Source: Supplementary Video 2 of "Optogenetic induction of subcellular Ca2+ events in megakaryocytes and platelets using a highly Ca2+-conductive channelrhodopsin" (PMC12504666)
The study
The authors put ChR2 XXM2.0, a blue-light-gated channel that passes calcium, into megakaryocytes (the bone marrow cells that make platelets) cultured from mouse bone marrow, and test what calcium entry does in them.

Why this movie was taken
It tests illumination of only part of a cell. Virally transduced megakaryocytes spread on a surface coated with 100 µg/ml fibrinogen were lit with a 488 nm laser for 3 min in a peripheral region (blue rectangle), then observed for 20 min. Two recordings play one after the other, with title cards: first without preincubation, then after preincubation with BAPTA-AM, a cell-permeant calcium chelator (100 µM in the video description; 20 µM in a figure legend). Images are greyscale brightfield taken with 633 nm light, every 30 s; no fluorescent marker is shown. The printed clock gives minutes after illumination. Scale bar 22 µm.

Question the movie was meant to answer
Do the shape and position of the cell change after local illumination, and if so where, and does chelating calcium make any difference?

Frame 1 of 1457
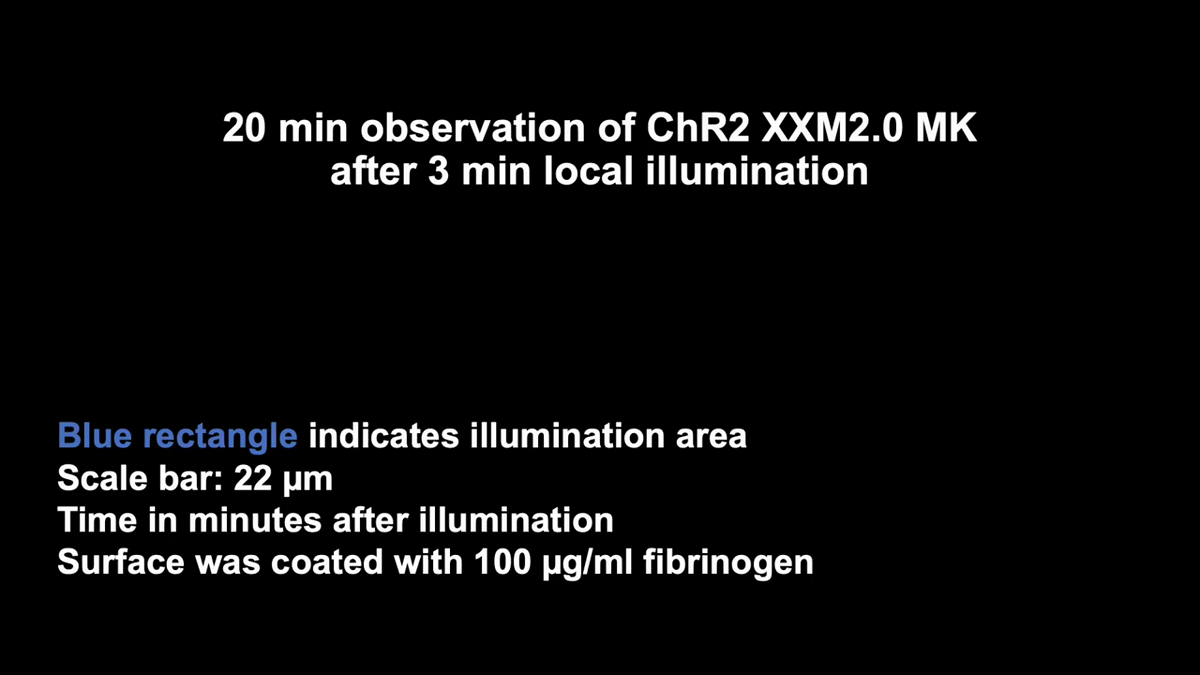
The system is a mouse megakaryocyte, the large polyploid marrow cell that makes platelets, adhering to fibrinogen. Its main fibrinogen receptor is integrin αIIbβ3, which links the matrix through talin and kindlin to actin. Branched actin pushes the edge outward, while myosin II pulls it in. Calcium can act on both sides of that balance: it can favour integrin activation through CalDAG-GEFI and Rap1, drive contraction through calmodulin and myosin light-chain kinase, and activate calpain, which cuts adhesion proteins. Normally, receptors trigger release from internal stores followed by store-operated entry, so calcium arrives together with other signals.

ChR2 XXM2.0 bypasses those receptors: blue light opens it directly in the plasma membrane. It also passes other cations, so depolarisation may accompany calcium entry. Lighting one peripheral region asks whether the cell reads a local influx as a spatial cue, and whether that edge then advances, retracts or stays put. Because buffers restrict calcium's spread, the response could stay local, although contraction could also move the whole cell. The later BAPTA-AM recording tests whether calcium is needed.

No cell is visible yet; the title card announces only the 20 min after a 3 min local illumination, so the cell's starting state is still unknown.

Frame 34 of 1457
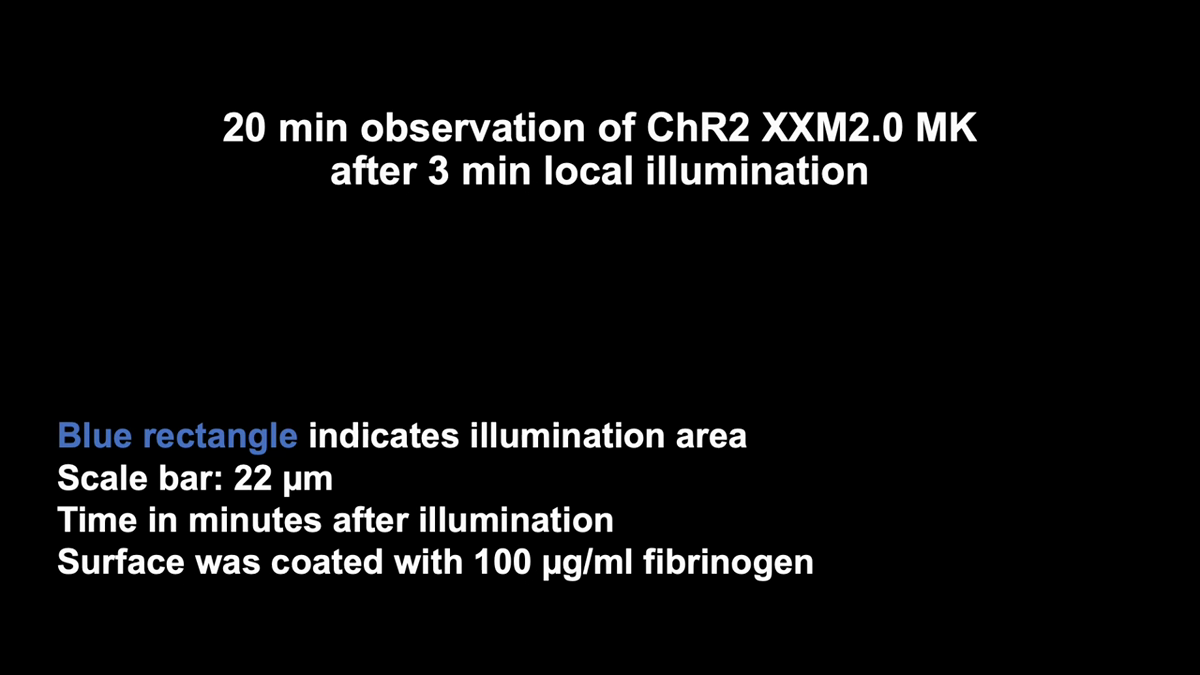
The megakaryocyte has not appeared yet. The title card is still up, so this interval covers no biological time and says nothing about how the cell responds.

The card does help set expectations, because its clock counts minutes after illumination. The recording should therefore mostly follow what the cell does once the light-driven influx is ending, rather than the influx itself. Channels of this type close in the dark, and pumps such as PMCA and SERCA normally clear cytosolic calcium within seconds to a few minutes. An edge that keeps moving for many minutes would therefore suggest that the 3 min pulse set off something longer-lasting, such as altered integrin adhesion, actin assembly or myosin activity. With no calcium reporter in the movie, that link would remain an inference from cell shape and from the comparison with BAPTA.

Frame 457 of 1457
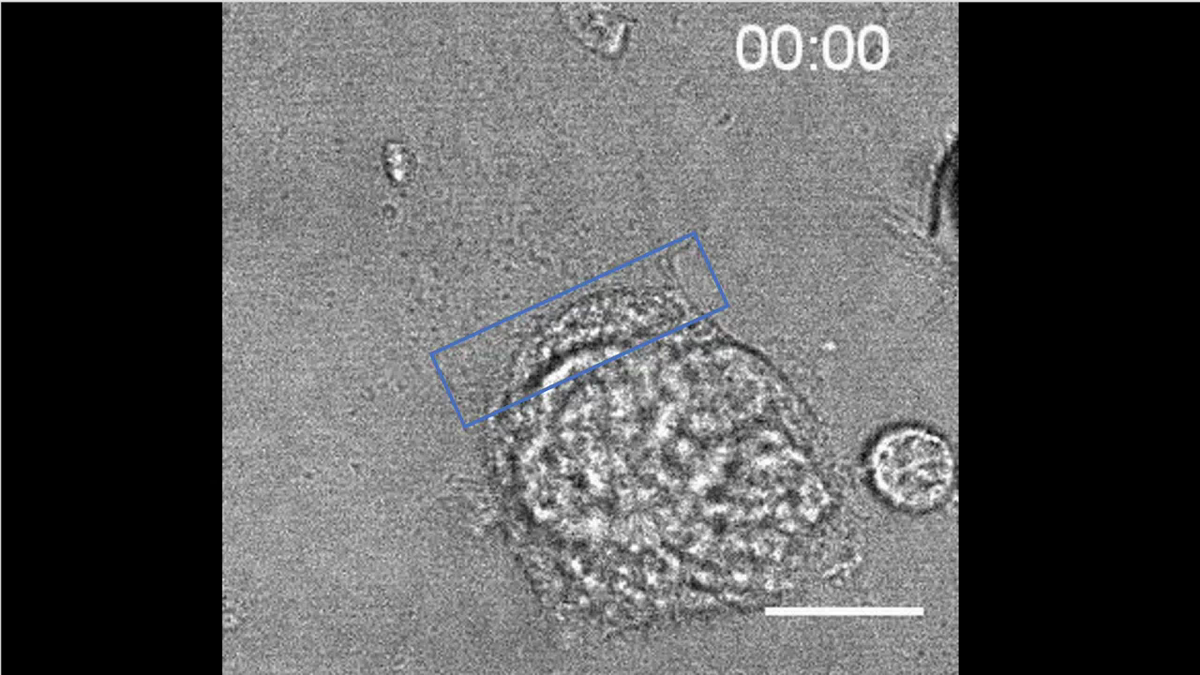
The megakaryocyte has spread on fibrinogen, with a thick granular body surrounded by a thin, uneven margin, about 50 µm across in all. This shape fits αIIbβ3 adhesions anchoring the periphery while actin holds the margin flat. The coarse granularity probably comes from the lobed nucleus, granules and internal membranes, which brightfield cannot separate.

The lit strip covers a broad, shallow bulge of this margin, a sliver of the body and some bare matrix. Calcium entering here would reach cortex and adhesions first, while most of the cell stays outside the beam.

This is probably the untreated recording, since the preceding card did not mention BAPTA. At 00:00 the light has already acted for 3 min, so the bulge may predate illumination or be an early response to it. No movement can be judged yet; this is the reference for later change, and the unlit margins offer an internal comparison.

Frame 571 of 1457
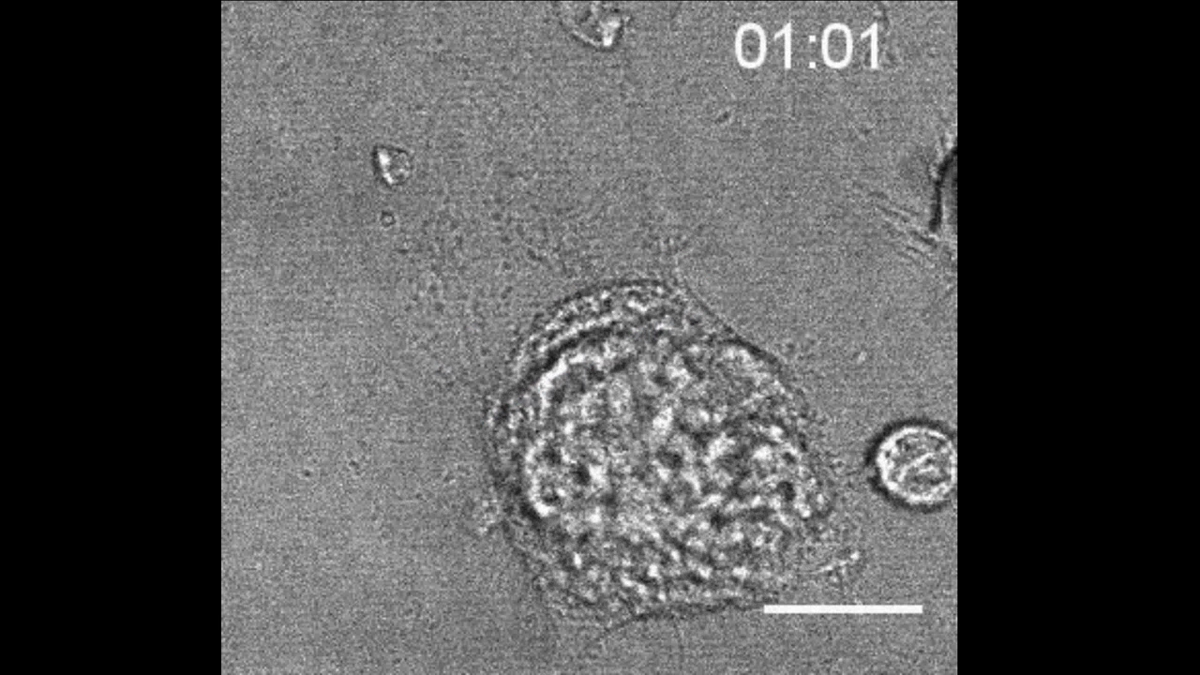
Within about a minute of the light ending, the megakaryocyte is already edging toward its lit side. The bulge that was illuminated gains a smoother, sharper outline and moves out by a little under 1 µm while debris on the substrate stays put, so its advance is small but real. The round neighbour rolls over this interval and is a poor reference.

The opposite, unlit margin draws in by about 0.5 µm, close to the limit of judgement. A curved strand at its tip, already faintly present at 00:00, shows more clearly and resembles a retraction fibre, which forms when adhesions stay attached while the membrane withdraws; a cleaner, better focused image could also explain why it stands out.

Local calcium entry is therefore not collapsing the nearby edge. Actin assembly with active αIIbβ3 could be extending the lit margin while myosin II starts to load the weakest, distant adhesions. Because the light had already been on for 3 min, this slow creep may have begun during illumination or before it.

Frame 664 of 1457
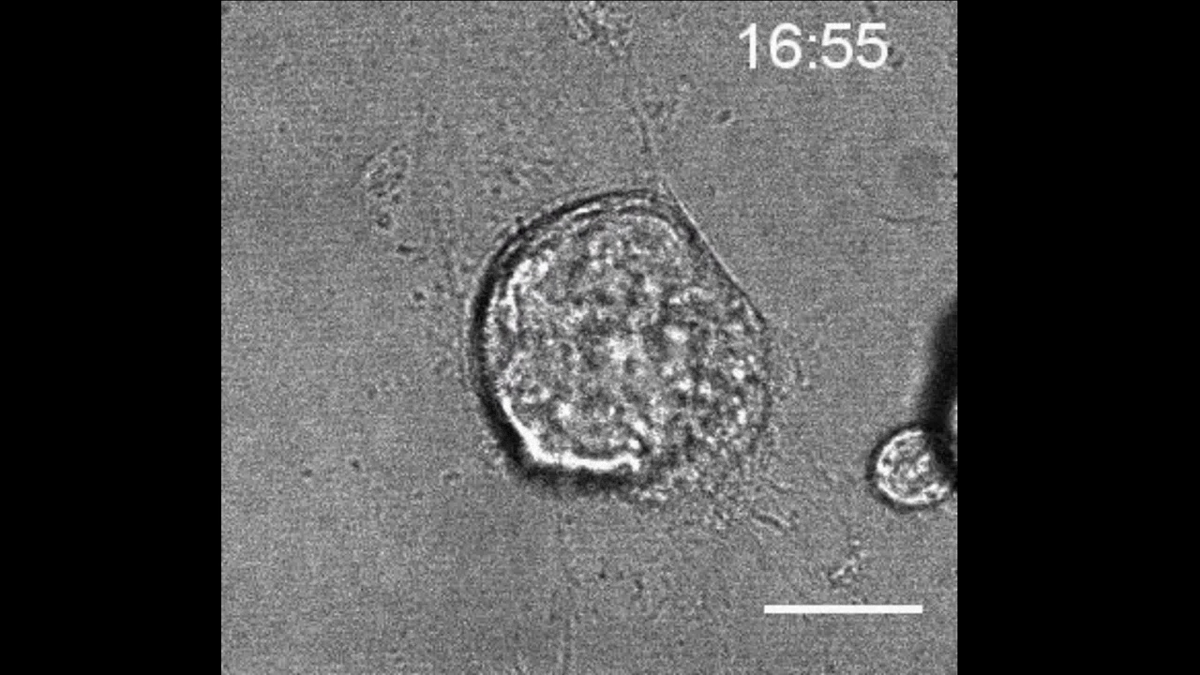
The megakaryocyte is now migrating toward its illuminated side: since the light ended its lit edge has advanced about 12 µm and the opposite margin has withdrawn about 18 µm. This extends the small movements seen at 1 min, and debris on the substrate stays in place, so it is not stage drift.

The front advances at roughly 0.7 µm/min for most of the interval and at nearly 1 µm/min in the last few minutes, long after the light ended. The rear starts at a similar pace but speeds up to about 1.4 µm/min after 7–8 min. Calcium entry has therefore probably set up a lasting polarity, with actin assembly and new αIIbβ3 adhesions in front and myosin II contraction behind. The trailing side rounds into a thick, high-contrast edge and leaves fibrous remnants, as expected when adhesions yield to contraction. The straight flank below the pointed corner suggests a tensed cortex strung between adhesions.

Because the rear outpaces the front, the cell's footprint shrinks by about a tenth, so this is contraction as well as locomotion. A pre-existing polarity could also explain the direction; the BAPTA recording bears on calcium's role.

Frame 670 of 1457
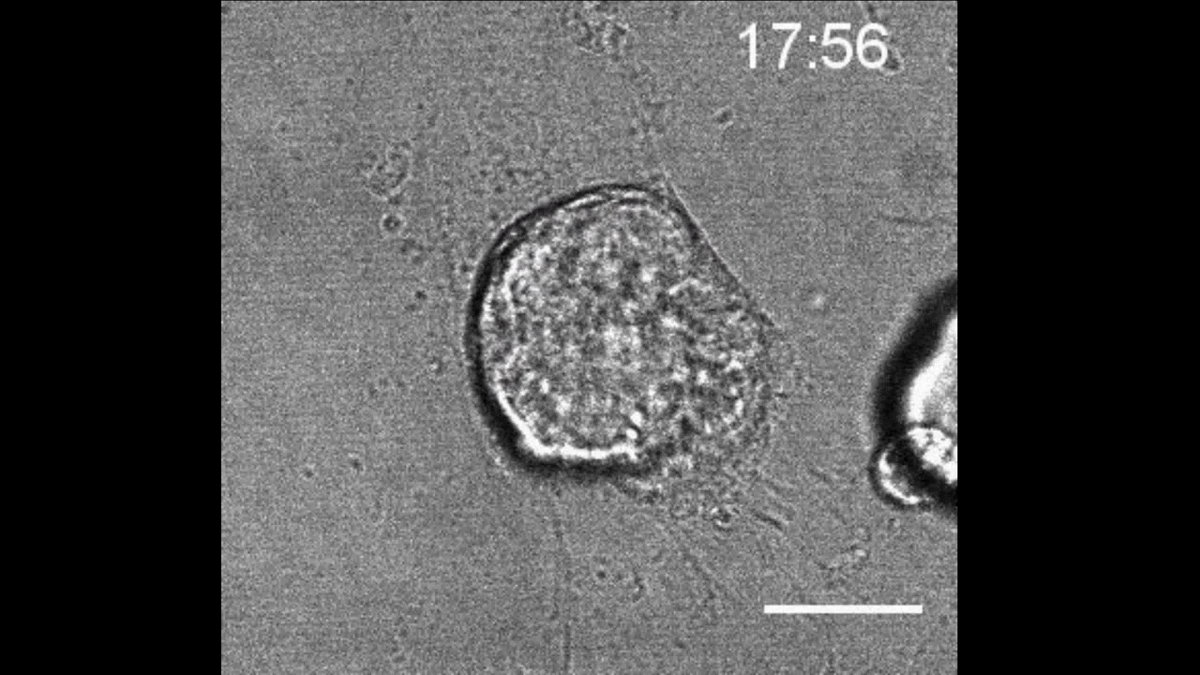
The megakaryocyte keeps migrating toward its lit side almost 18 min after the light ended, without slowing: in this minute the front gains about 1 µm and the thick trailing edge follows by about 1.5 µm. The polarity therefore still drives both ends of the cell.

The contents move as well. Behind the front, the granular body advances nearly twice as far as the outer rim and the gap between them narrows, which suggests that cytoplasm is moving up into the flattened margin. Actomyosin tension probably drives this flow.

The straight flank stays taut, and its lower end reaches about 1 µm farther out. Next to it, the granular body separates more clearly into a rounded main mass and a flatter lobe that remains close to the fibrous remnants. That lobe probably still has adhesions, so the rear is releasing unevenly. A shift in focus could exaggerate the change in granularity. The large object drifting in nearby is probably a bubble or droplet rather than a cell response.

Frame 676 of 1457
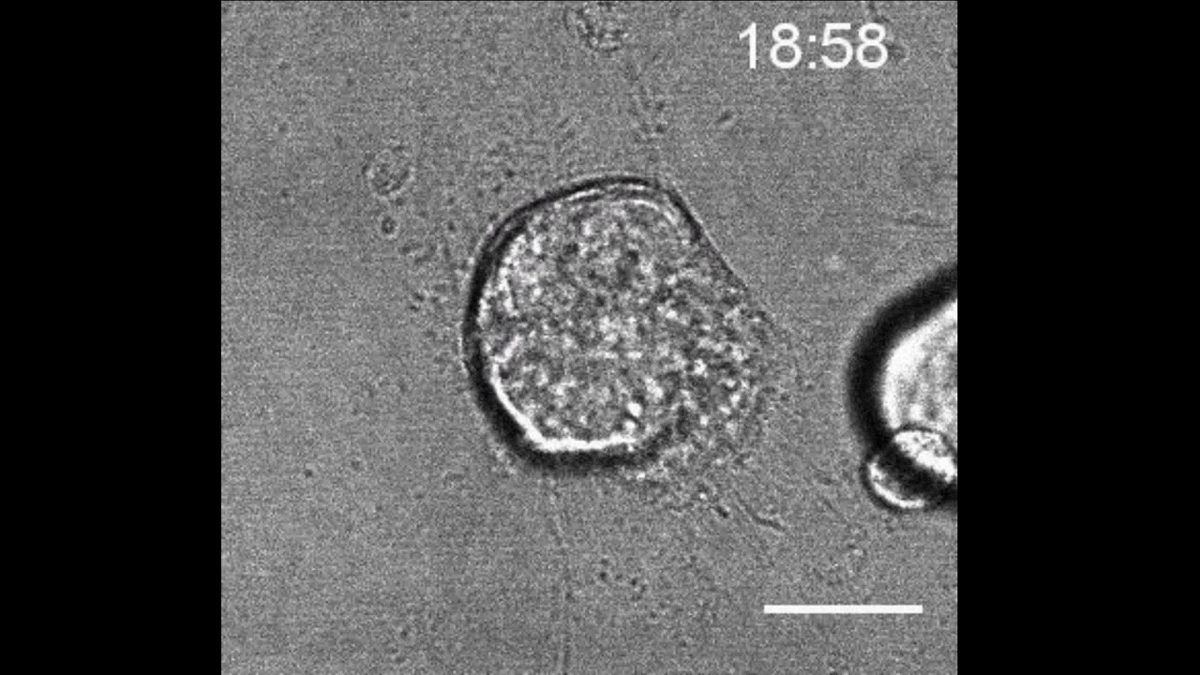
The megakaryocyte continues to advance while it clears its trailing side. The front gains about 1 µm and the thick trailing edge follows by about 1.3 µm, so protrusion and rear release remain coupled. The underside of the granular lobe beside the fibrous remnants draws in by about 1–2 µm, its faint outer fringe thins, and separate strands stay on the substrate. This supports the earlier idea that the lobe was the last well-attached part of the rear: actomyosin tension is probably pulling its contents toward the main body as its αIIbβ3 adhesions give way.

The pointed corner blunts, and the thick rim now curves around it onto the upper flank. The cortex there has probably lost an anchor and is rounding under tension, although focus affects how thick the rim looks.

The flank moves out slightly with the advancing front, by about 0.5 µm, and its lower end holds the position it reached a minute earlier, probably at a surviving adhesion.

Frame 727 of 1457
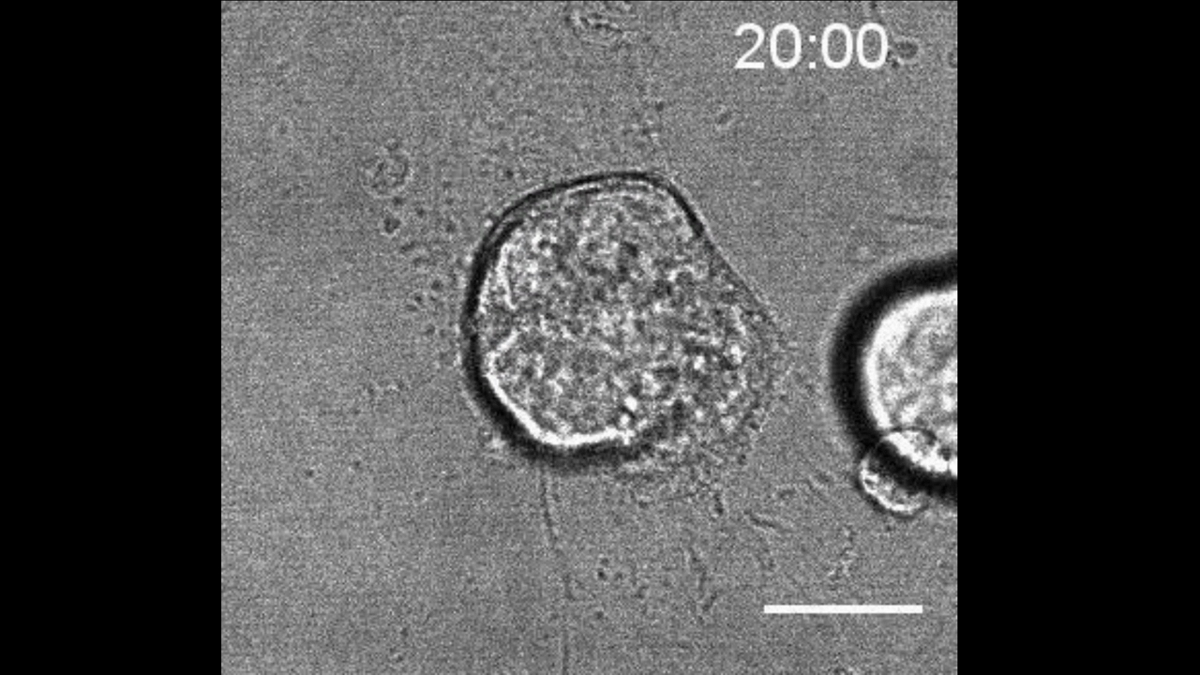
The megakaryocyte ends this recording still polarised toward the side that was lit. Over the last minute its front gains a little under 1 µm and the thick rear rim follows by a similar amount, close to the earlier pace. From 00:00 the lit edge has advanced about 15 µm in all. The sequence then holds at 20:00, so the stillness that follows is not the cell stopping.

The lobe beside the fibrous remnants shows a thin outer fringe again, while the lower end of the taut flank stays within about 0.5 µm of where it was. The lobe is therefore still partly attached: its margin may alternate between brief actin-driven protrusion and myosin-driven withdrawal while some αIIbβ3 adhesions hold, although sharper focus could also reveal the fringe.

For this cell, the net outcome is movement toward the illuminated edge that long outlasts the light. That fits calcium setting a lasting polarity, but cannot show that calcium was necessary; the BAPTA recording tests this.

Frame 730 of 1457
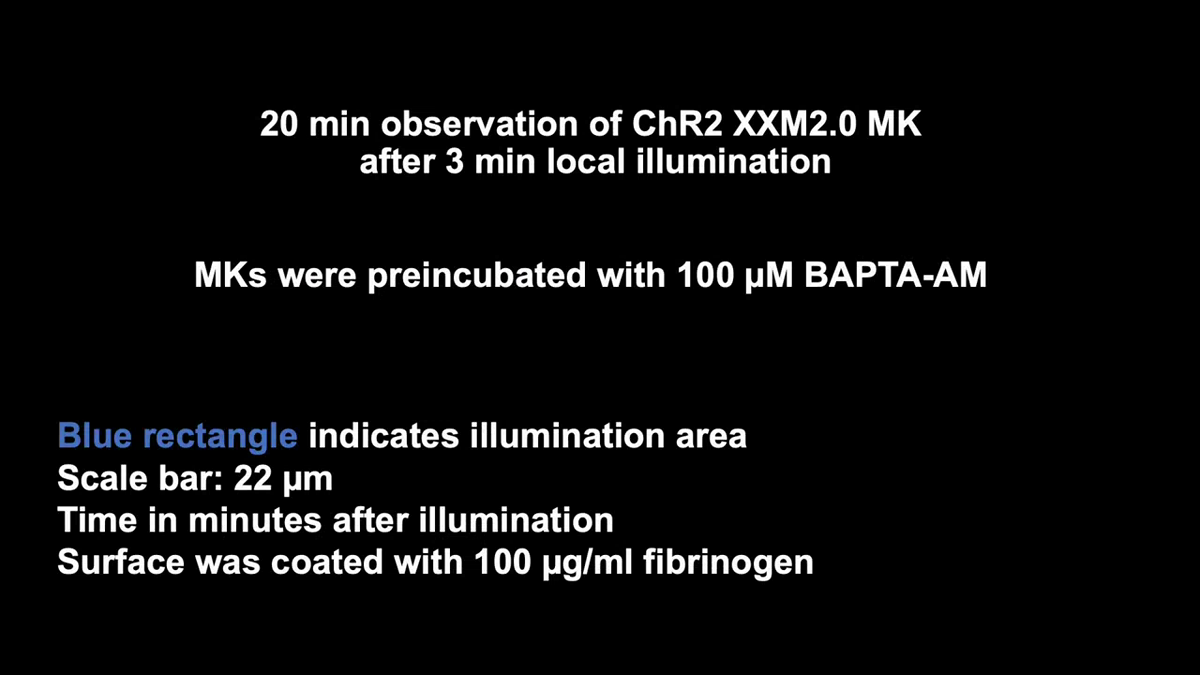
The system now switches to megakaryocytes preloaded with BAPTA-AM, so the first recording was indeed the untreated one. No cell is visible yet, and the card covers no biological time.

Esterases inside the cell normally cut the AM groups off, trapping BAPTA, which binds calcium within microseconds. The channel should still open, so depolarisation and entry of other cations should persist while the rise in free calcium is blunted. If calcium set the earlier polarity, this cell should neither advance toward the light nor release its far side. Similar migration would point to depolarisation, a light effect or pre-existing polarity, or to calcium saturating the buffer during 3 min of influx.

A still cell would need care too: BAPTA also lowers resting calcium signals, and in other cells it can disturb the cytoskeleton independently of chelation. How well this cell has spread beforehand therefore matters.

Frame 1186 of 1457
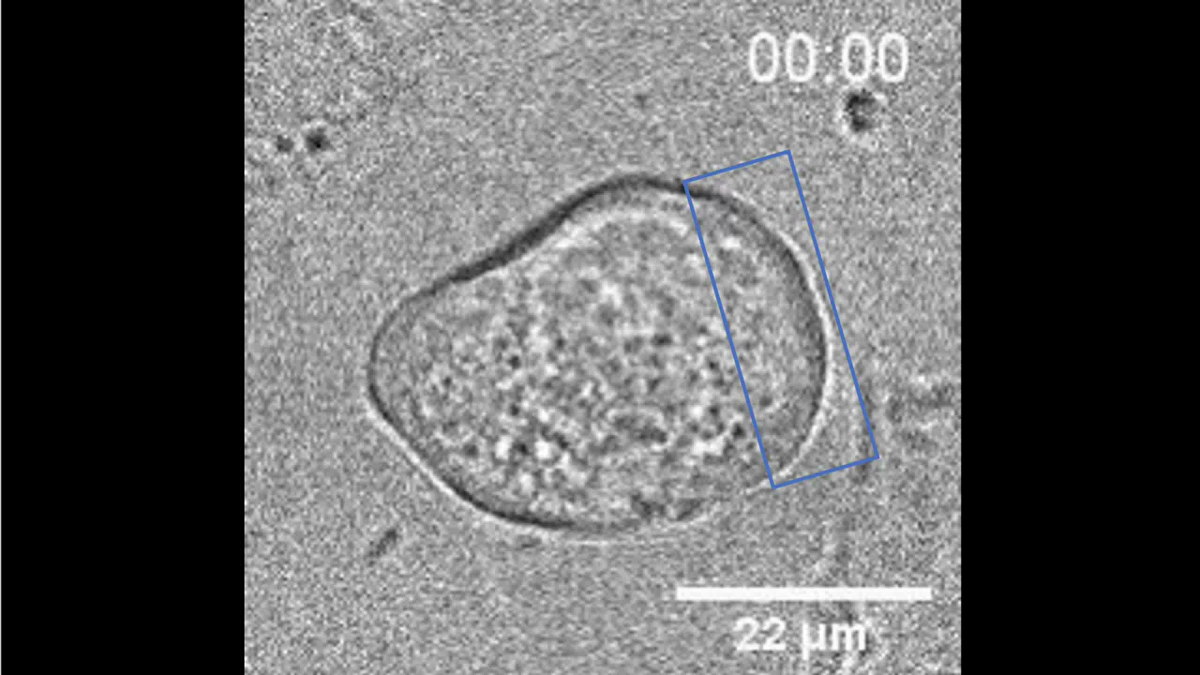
The BAPTA-loaded megakaryocyte is attached and partly spread on fibrinogen, so the chelator has not abolished adhesion. It is about 40 by 31 µm, smaller than the untreated cell was at the start, and the granular body fills most of its smooth outline. The ragged thin margin of the untreated cell is missing. Blunted calcium could limit αIIbβ3 activation and edge activity, but cell-to-cell variation explains this equally well.

The lit strip covers a broad convex edge with a clearer, organelle-poor zone, while the opposite end is narrower and joined to it by a concave flank. That flank suggests cortex under tension between adhesions, so some actomyosin pull probably persists. The cell is therefore already asymmetric at 00:00, with its front-like side in the light. This asymmetry may predate illumination or have formed during it, and movement toward the light would not by itself show a calcium-independent response. No movement can be judged yet.

